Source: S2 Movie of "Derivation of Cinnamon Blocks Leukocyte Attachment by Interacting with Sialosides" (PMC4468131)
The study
The authors test whether IND02, a pentameric type A procyanidin from cinnamon bark, affects how leukocytes interact with endothelial cells and selectin-coated surfaces under flow, and how selectins bind sialic-acid-containing glycans.

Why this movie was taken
It is the condition with TNF-α-activated endothelium and no IND02, one of three flow-chamber movies (the others: endothelium without TNF-α; activated endothelium with IND02-treated monocytes). Human umbilical vein endothelial cells (HUVECs) were grown to confluence in a flow chamber slide and activated with TNF-α (10 ng/ml, 16–18 h). Human THP-1 monocytic cells (5x10^5/ml), preincubated with PBS for 0.5 h at 37°C, were perfused over them at a constant 0.5 dynes/cm2. Single panel, greyscale, apparently transmitted light; no fluorescent marker is described. The methods state images every 10 s and counting of adherent cells after 20 min of perfusion; the frames show no clock or scale bar, so the exact time span and scale are unsure. Many file frames are repeats (about 121 of 299 distinct).

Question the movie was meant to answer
How do PBS-treated THP-1 cells behave when flowed over TNF-α-activated HUVECs, and do any roll or attach over time?

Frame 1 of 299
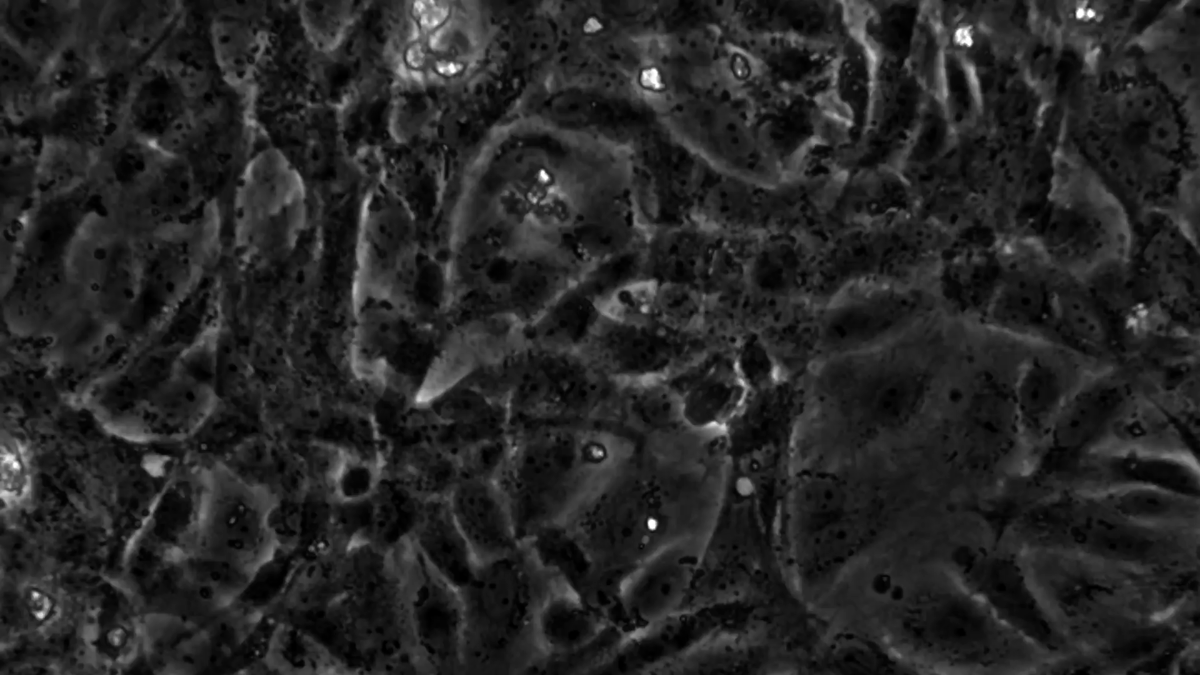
The endothelium here is primed to capture leukocytes. In other work, 16–18 h of TNF-α drives NF-κB-dependent expression of E-selectin, VCAM-1 and ICAM-1 on HUVECs. E-selectin binds sialylated, fucosylated glycans (sialyl-Lewis x type) on monocyte ligands such as PSGL-1, forming fast, short-lived bonds that slow a cell and let it roll. Chemokine signals can then activate the monocyte's integrins, chiefly VLA-4 and LFA-1, which hold VCAM-1 and ICAM-1 firmly enough to resist shear. At 0.5 dynes/cm2 the drag is gentle, so bonds have time to form. THP-1 cells without IND02 give the uninhibited baseline against which selectin blockade is judged.

The HUVECs form a nearly continuous sheet, with nuclei and dark cytoplasmic granules visible by their refraction. The cells vary from slender and elongated to one very broadly spread cell, and show no common alignment; the elongated forms fit TNF-α's known cytoskeletal remodelling, though culture variation could also explain them. No clear population of round monocytes sits on the sheet yet. The few small bright bodies are probably vesicles, dead-cell remnants or debris, although an early-arriving THP-1 cell cannot be excluded. Adhesion molecules are invisible here, so activation must be inferred from monocyte behaviour.

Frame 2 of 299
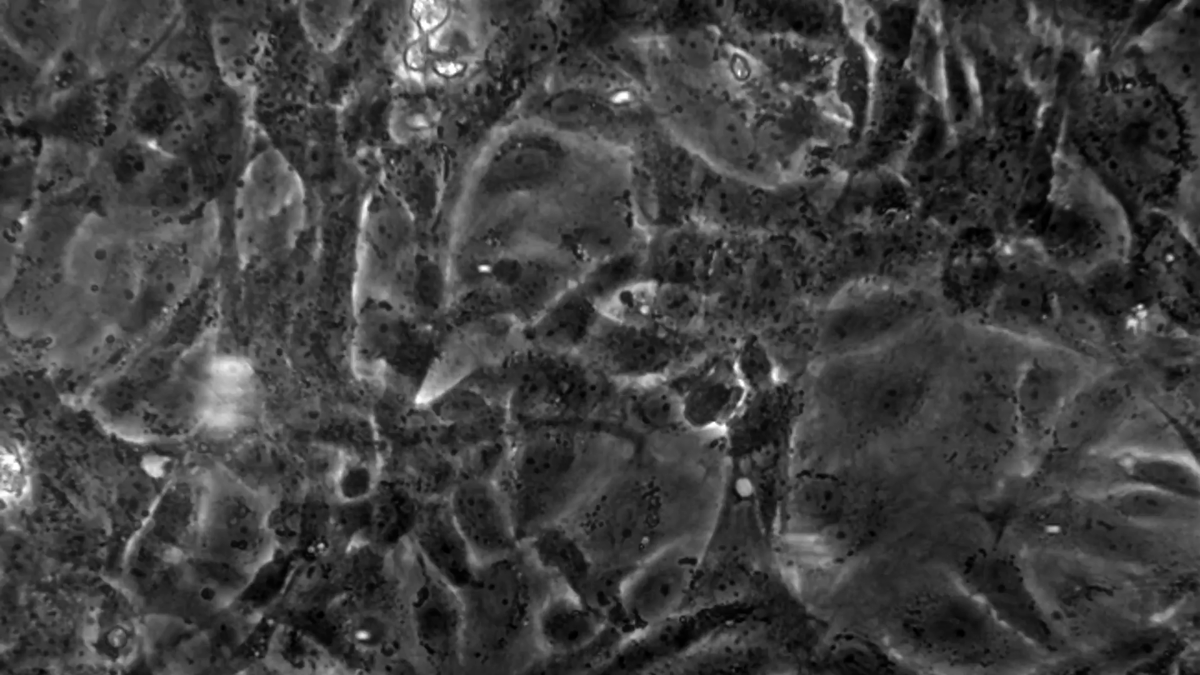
Perfusion appears to be carrying material across the endothelium, but no monocyte has clearly been captured. A large, blurred bright body lies over the edge of one HUVEC, and fainter streaks cross the margin of the very broadly spread cell. These are probably THP-1 cells, or a small clump, moving during the exposure, since a stationary cell in focus would show a crisp rim. A single frame cannot separate free flow from fast rolling on E-selectin; rolling would require the same cell to advance slowly over successive frames.

Several small bright bodies seen on the sheet earlier have gone, including those over the large rounded HUVEC, while others have appeared elsewhere. This supports loose debris or settled particles swept by the flow rather than vesicles inside the endothelium, although one bright body between neighbouring HUVECs stays put. The HUVEC borders and nuclei hold their positions, so this gentle shear moves loose material without visibly disturbing the monolayer.

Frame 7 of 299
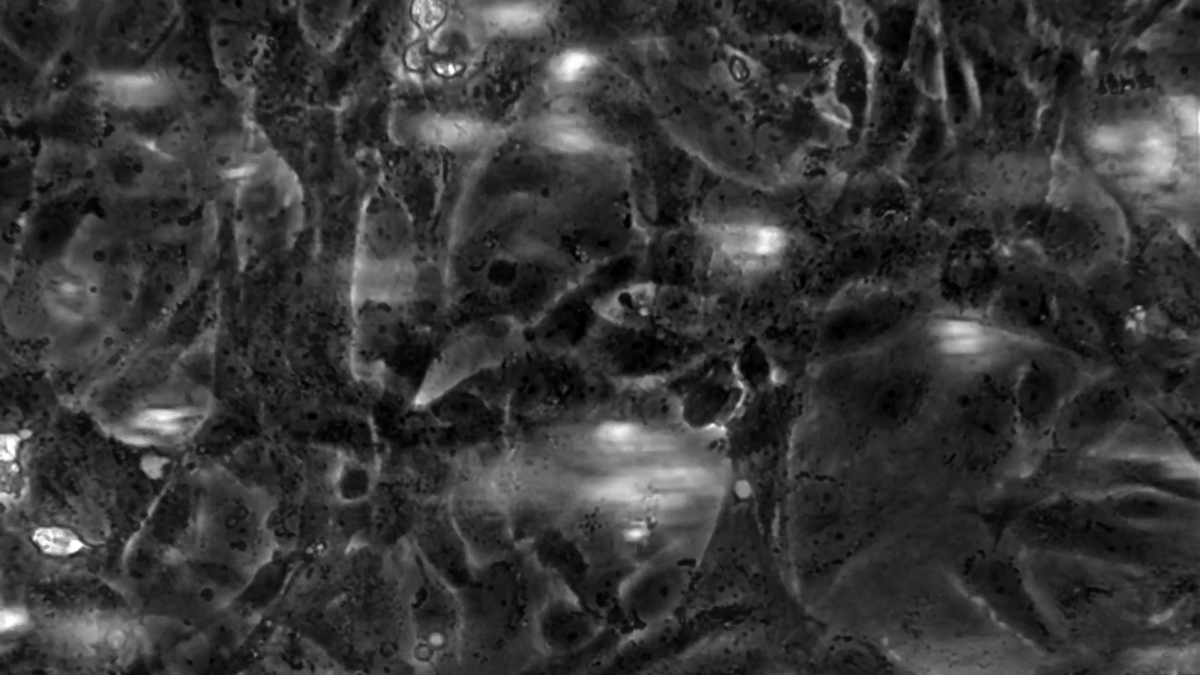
The THP-1 suspension is now crossing the endothelium in numbers, and one or two cells may have been captured. Many bright streaks, all drawn out along one axis, lie over HUVECs in different places each time, as expected of monocytes or clumps moving during the exposure. Long, faint streaks are probably cells higher in the stream, where flow is faster. The compact bright bodies beside the very broadly spread HUVEC, gone by now, probably travelled slower and nearer the wall, where E-selectin could engage their ligands. None can be followed from frame to frame, so rolling is not shown.

The clearest capture candidate is a newly arrived, sharply outlined body, drawn out at one end into a fine point along the flow axis. Its crispness means it barely moved during the exposure. The point could be a membrane tether stretched by drag, but that is a guess, and a lodged clump of debris remains possible. A second crisp body, with a small knob, has lodged at the left margin of the sheet against a cluster that was there from the start. If either stays put, integrin-mediated arrest becomes more likely. The HUVECs themselves hold their borders.

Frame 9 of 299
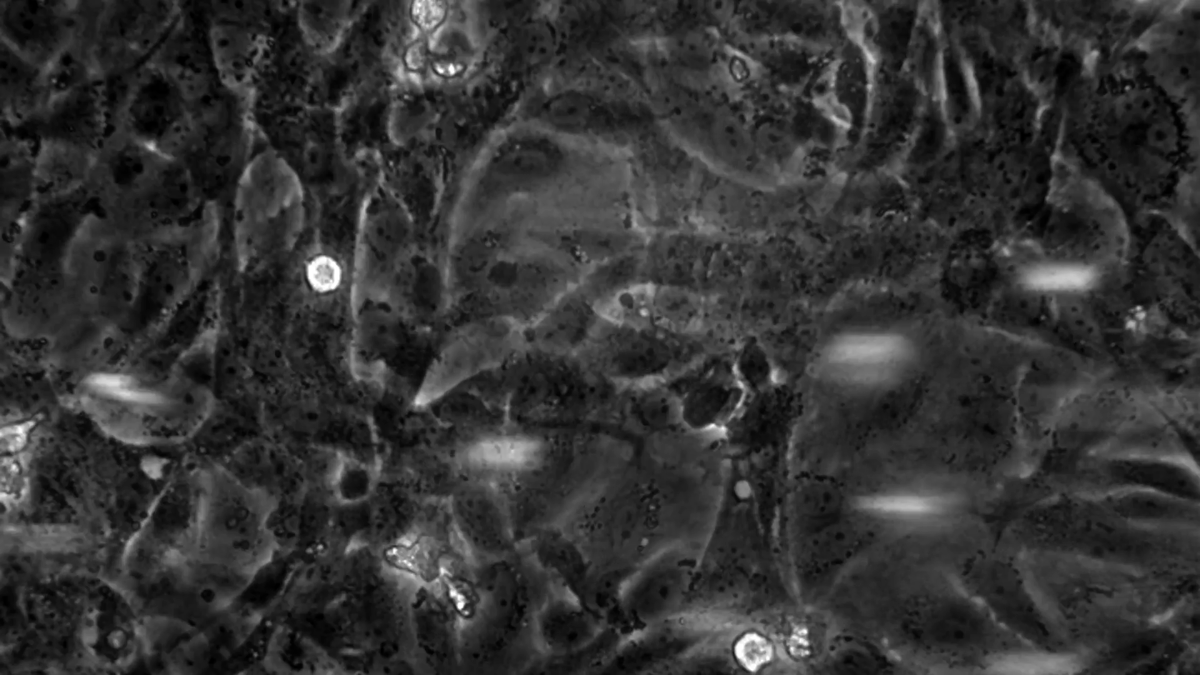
Single THP-1 monocytes now seem to be slowing or stopping on the endothelium. Two newly arrived bodies, one between slender HUVECs and one over the lower part of the sheet, are round with crisp rims and granular interiors. They barely moved during the exposure, while neighbours in the stream still smear into streaks along the flow axis. Capture probably begins with E-selectin bonds, but one image cannot tell slow rolling or a brief tether from integrin-mediated arrest. Their still-round shape shows no spreading, as expected just after contact.

The pointed capture candidate has left its site, so it was not firmly arrested; it was either transiently tethered or loose debris. The knobbed body at the left margin has stayed and drawn its knob out into a tail, which makes it the first contact to outlast one image and probably a live monocyte. Irregular, sharply outlined clumps have meanwhile appeared over other HUVECs, perhaps aggregated or damaged cells. The cluster at the upper edge of the sheet also holds its place, but it was there before any monocytes streamed past, so it says nothing about capture under flow. Fewer streaks suggest that monocytes arrive in uneven bursts.

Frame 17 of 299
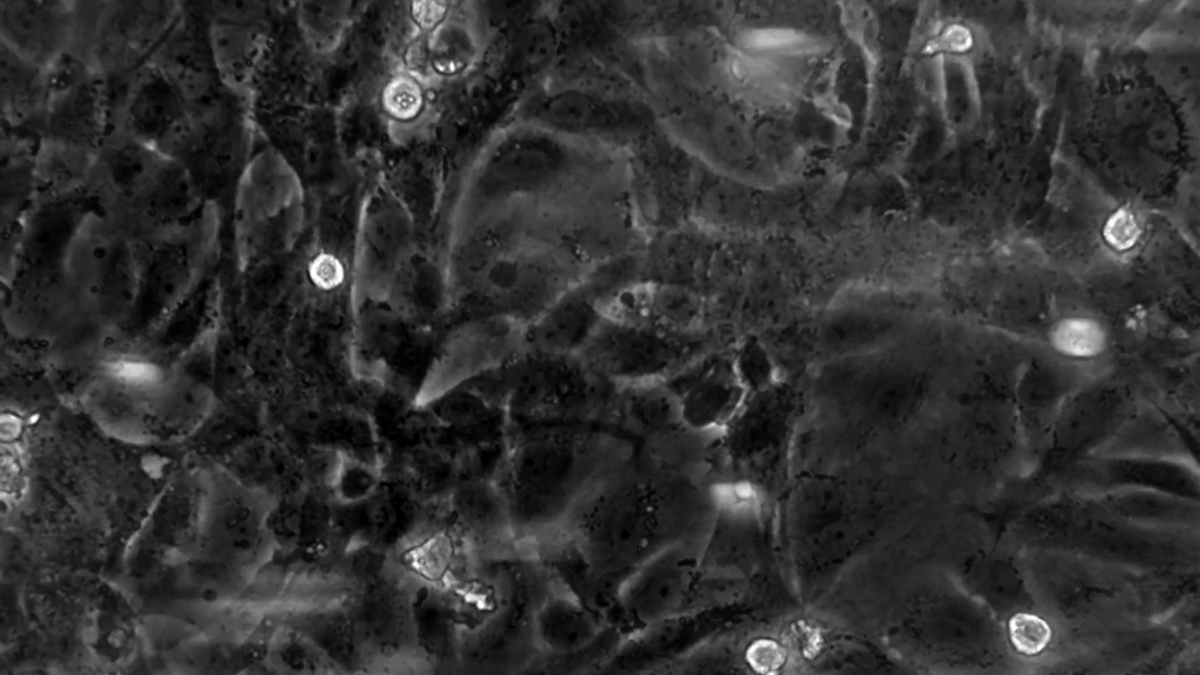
The activated endothelium has moved from isolated contacts to repeated capture of monocytes. The crisp round THP-1 cell between the slender HUVECs has held its site while streaks kept passing, and the lower one shifted by less than its own diameter, then held. This makes firm adhesion more likely than a brief tether, probably through VLA-4–VCAM-1 and LFA-1–ICAM-1, although persistent selectin bonds could suffice at such low shear.

At least four more cells have joined them. A cell with a narrow extension arrived first near the upper edge; three more then appeared together, one beside the established cluster. All keep nearly the same positions in later images. None shows a stepwise approach, so any rolling was short or fell between images. The extension lies roughly along the flow axis and could be a tether or early protrusion. One newcomer is angular, but most remain round, with no clear spreading. The irregular lower clump changes outline without leaving, so it is attached but can flex or turn under drag.

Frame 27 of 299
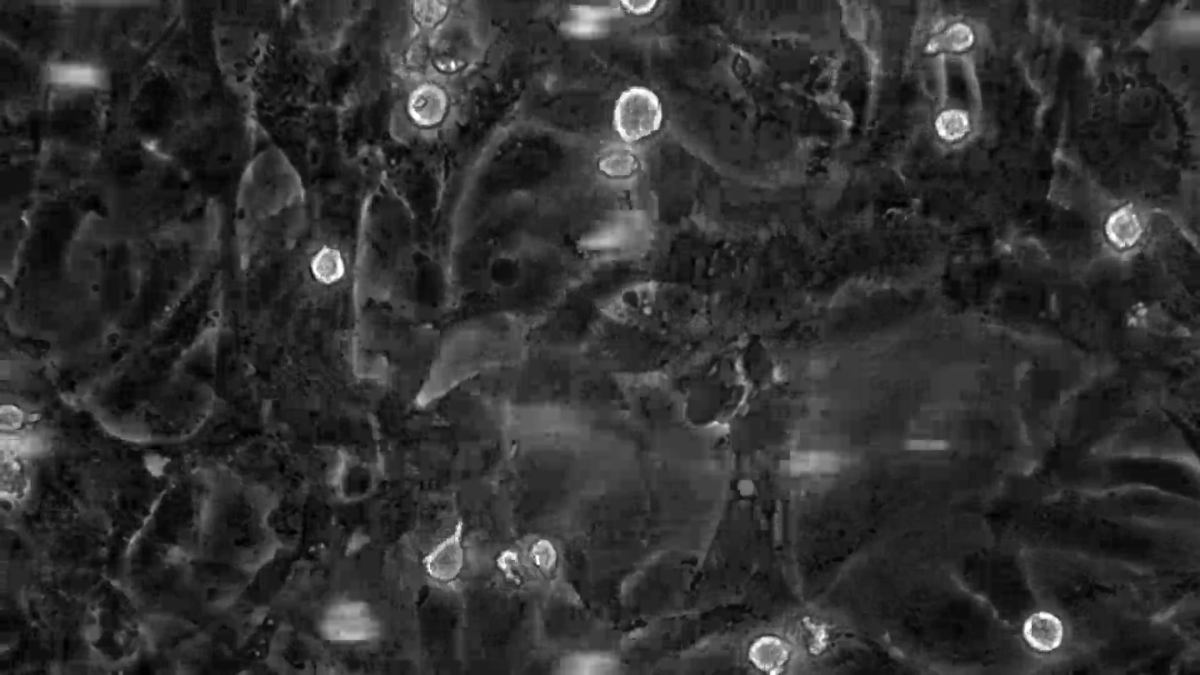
Capture continues, and some attached THP-1 cells now creep along the flow axis, the first sign of rolling-like movement. One cell arrived below the monocyte with the extension, shifted slightly, then held. A larger newcomer advanced by about three-quarters of its own width between two distinct images, and a small, dim, oval cell has just appeared below it. The round cell in the upper cluster and the lower-right cell moved the same way by half a diameter or less, while the HUVECs stayed put. This shared direction suggests drag is turning over adhesive bonds, probably E-selectin bonds releasing behind the cell and reforming ahead. The cluster cell's rearranged interior could mean it rotated, but focus could also change it. The cell between the slender HUVECs barely shifted, so its hold is probably firmer.

The lower irregular clump has separated: one part now sits apart as two small bodies, while the other becomes a teardrop with a thin process crossing the flow axis. That fits active protrusion or a side attachment better than a drag-drawn tether, and makes passive flexing alone less likely.

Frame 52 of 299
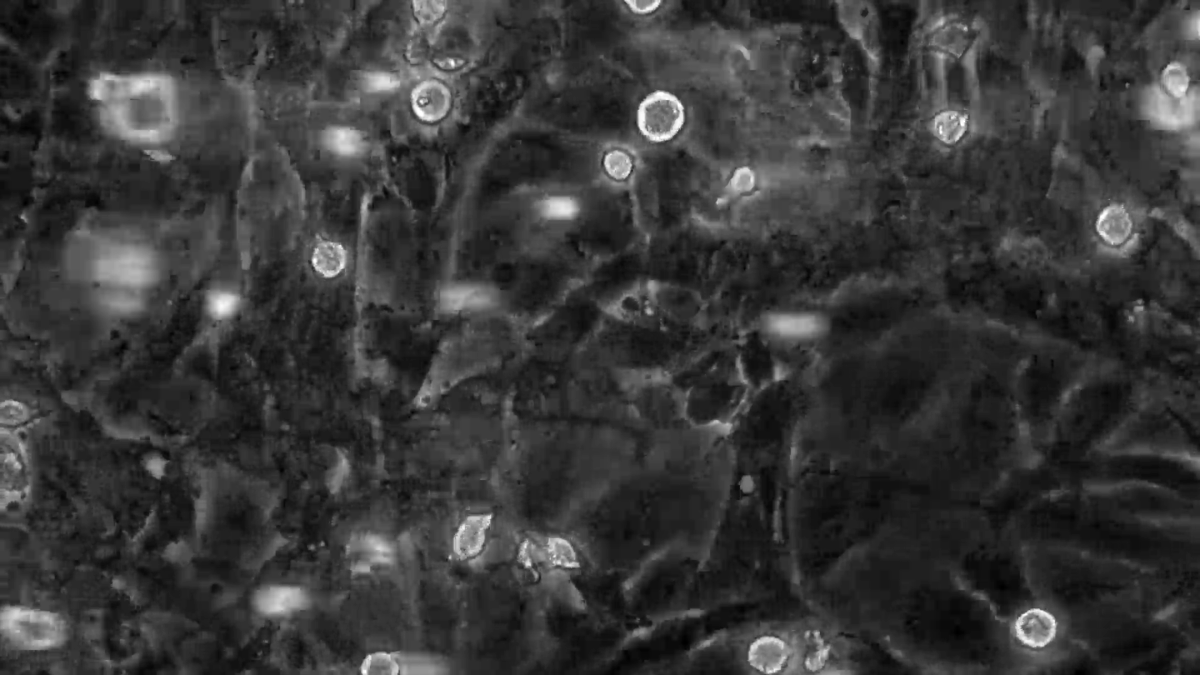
Several captured THP-1 cells have passed from holding on to changing shape and crawling, which points to integrin–actin engagement beyond selectin tethering. The monocyte with the extension near the upper edge has lost its bright rim gradually, over several images at one site, and become a thin, angular outline. So gradual a change fits flattening onto the endothelium better than detachment; the start of migration beneath it is possible. The teardrop cell shifted across the flow axis toward its process, which disappeared as the body became leaf-shaped. This supports the process having been a leading protrusion. Of its two small neighbours, one broadened into a rimmed cell and is probably a live monocyte, while the other stayed granular and irregular and may be a damaged cell or debris.

The large round cell advanced, then slowed almost to a stop, while the right-hand and lower-right cells drifted slightly the opposite way, by a third of a diameter or less. Drag cannot explain both directions, so rolling is a weaker explanation here and slow crawling a better one. Recruitment also continues: a round cell at the lower edge has held since arriving, and a tailed one has just appeared.

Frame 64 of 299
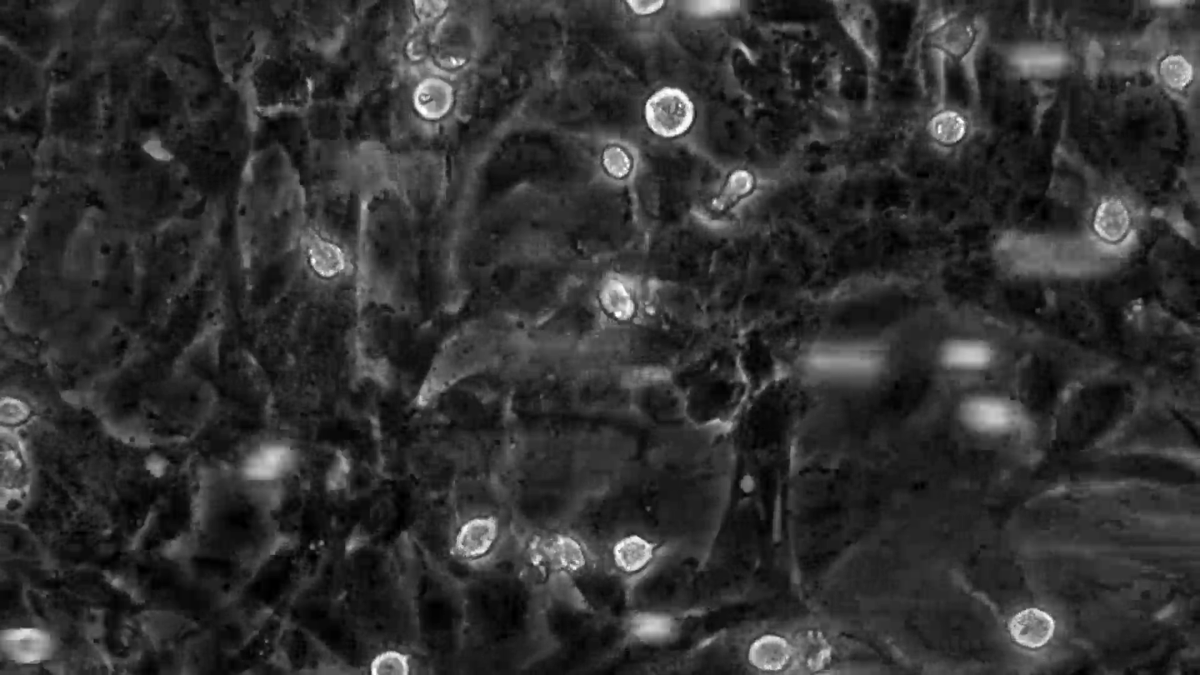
The monocytes keep being captured, and some held cells are polarizing, which suggests that adhesion is now coupled to actin-driven shape change. Two more THP-1 cells stopped on the central HUVECs one after the other, and a third near the upper right margin just before them; all kept their sites in the following images. None shows a slow approach, so capture again looks abrupt at this sampling, and rolling remains undemonstrated.

The long-held cell between the slender HUVECs stayed almost in place, then drew out into a teardrop toward its elongated neighbour, along a fine line already visible beside it. This is probably a protrusion following a surface contact, and its late appearance fits arrest before polarization. The tailed newcomer has also held, its tail now thicker and more distinct. The body beside the round cell at the lower edge stays granular and lacks a bright rim, so it is more likely a damaged cell or debris than a flattening monocyte.

The flattened monocyte near the upper edge changes from an angular to a more rounded outline, so it is probably a spread, living cell rather than bare endothelium. No clearly attached cell was lost.

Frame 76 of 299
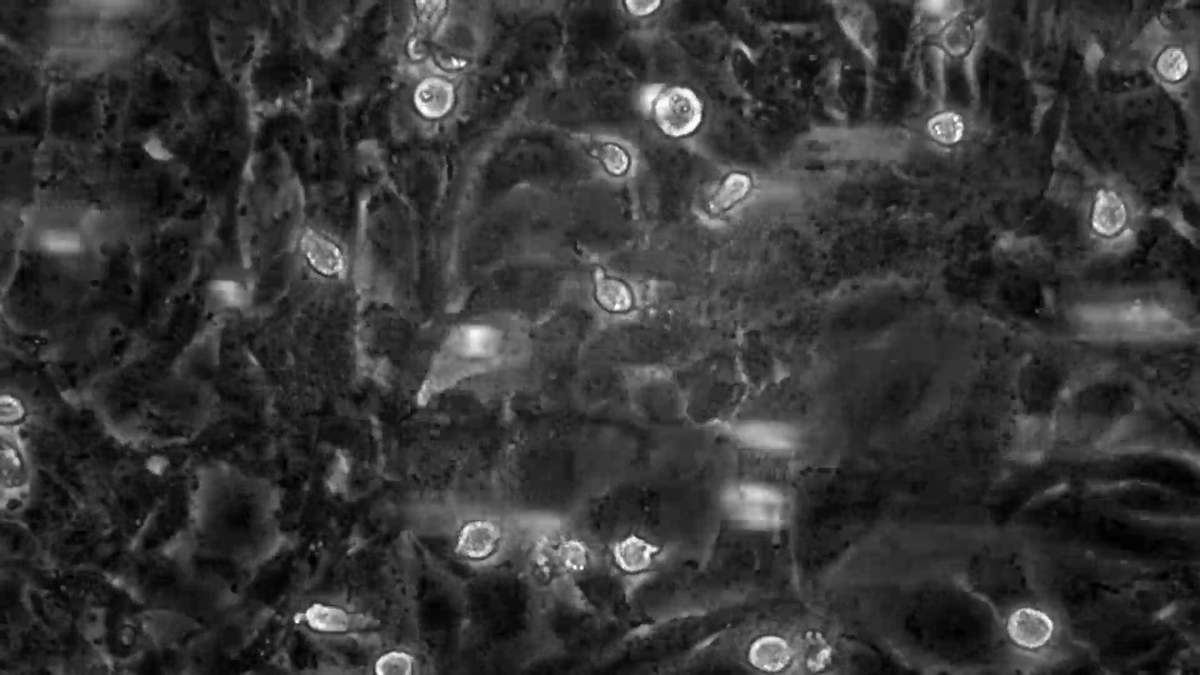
The recently captured THP-1 cells are now polarizing, probably because integrin bonds and endothelial chemokines are directing actin to one side of each cell. Of the two on the central HUVECs, the lower one has changed from an oval to a body with a distinct blunt extension, and the upper one has become pear-shaped. The tailed monocyte is filling out into a spindle, as if its body is flowing into its own extension, and the cell between the slender HUVECs has shortened from a teardrop to an elongated oval. Protrusions therefore extend and retract without the cells losing their hold, which suggests they are probing the surface.

Displacements stay well below a cell diameter and still run both ways along the flow axis: the large round cell creeps one way while several others inch back, again favouring crawling over rolling.

Many monocytes streak past uncaptured; only one crisp newcomer appears, near the lower edge, elongated along the flow axis with a pointed end. It may be tethered, but whether it holds is unknown.

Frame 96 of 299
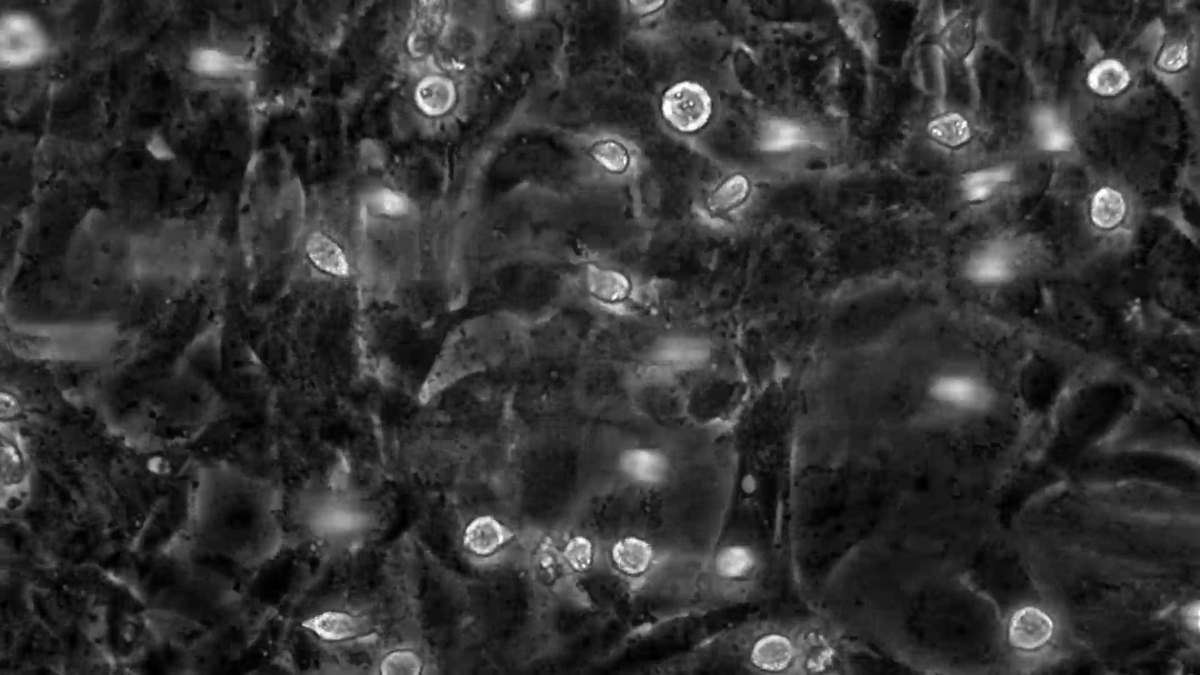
The activated endothelium keeps its captured monocytes while they remodel, so adhesion is outlasting individual protrusions. The elongated THP-1 cell near the lower edge, uncertain before, has held its site with less than a cell length of shift and is now a spindle pointed at both ends. Nearby, an angular monocyte has rounded up as its protrusion retracted, whereas the cell on the other side of the small clump has grown a short point toward it. The cell between the slender HUVECs has tapered again at one end. Such unsynchronised extension and retraction fits actin-driven probing over integrin bonds that turn over piecemeal, though adhesion molecules are not visible.

One crisp round monocyte has just appeared near the upper margin, with no slow approach seen; whether it holds is unknown. Many others now pass as compact blurs rather than long streaks, probably slower and nearer the wall. A brief fall in flow could do the same, so this is not evidence of rolling.

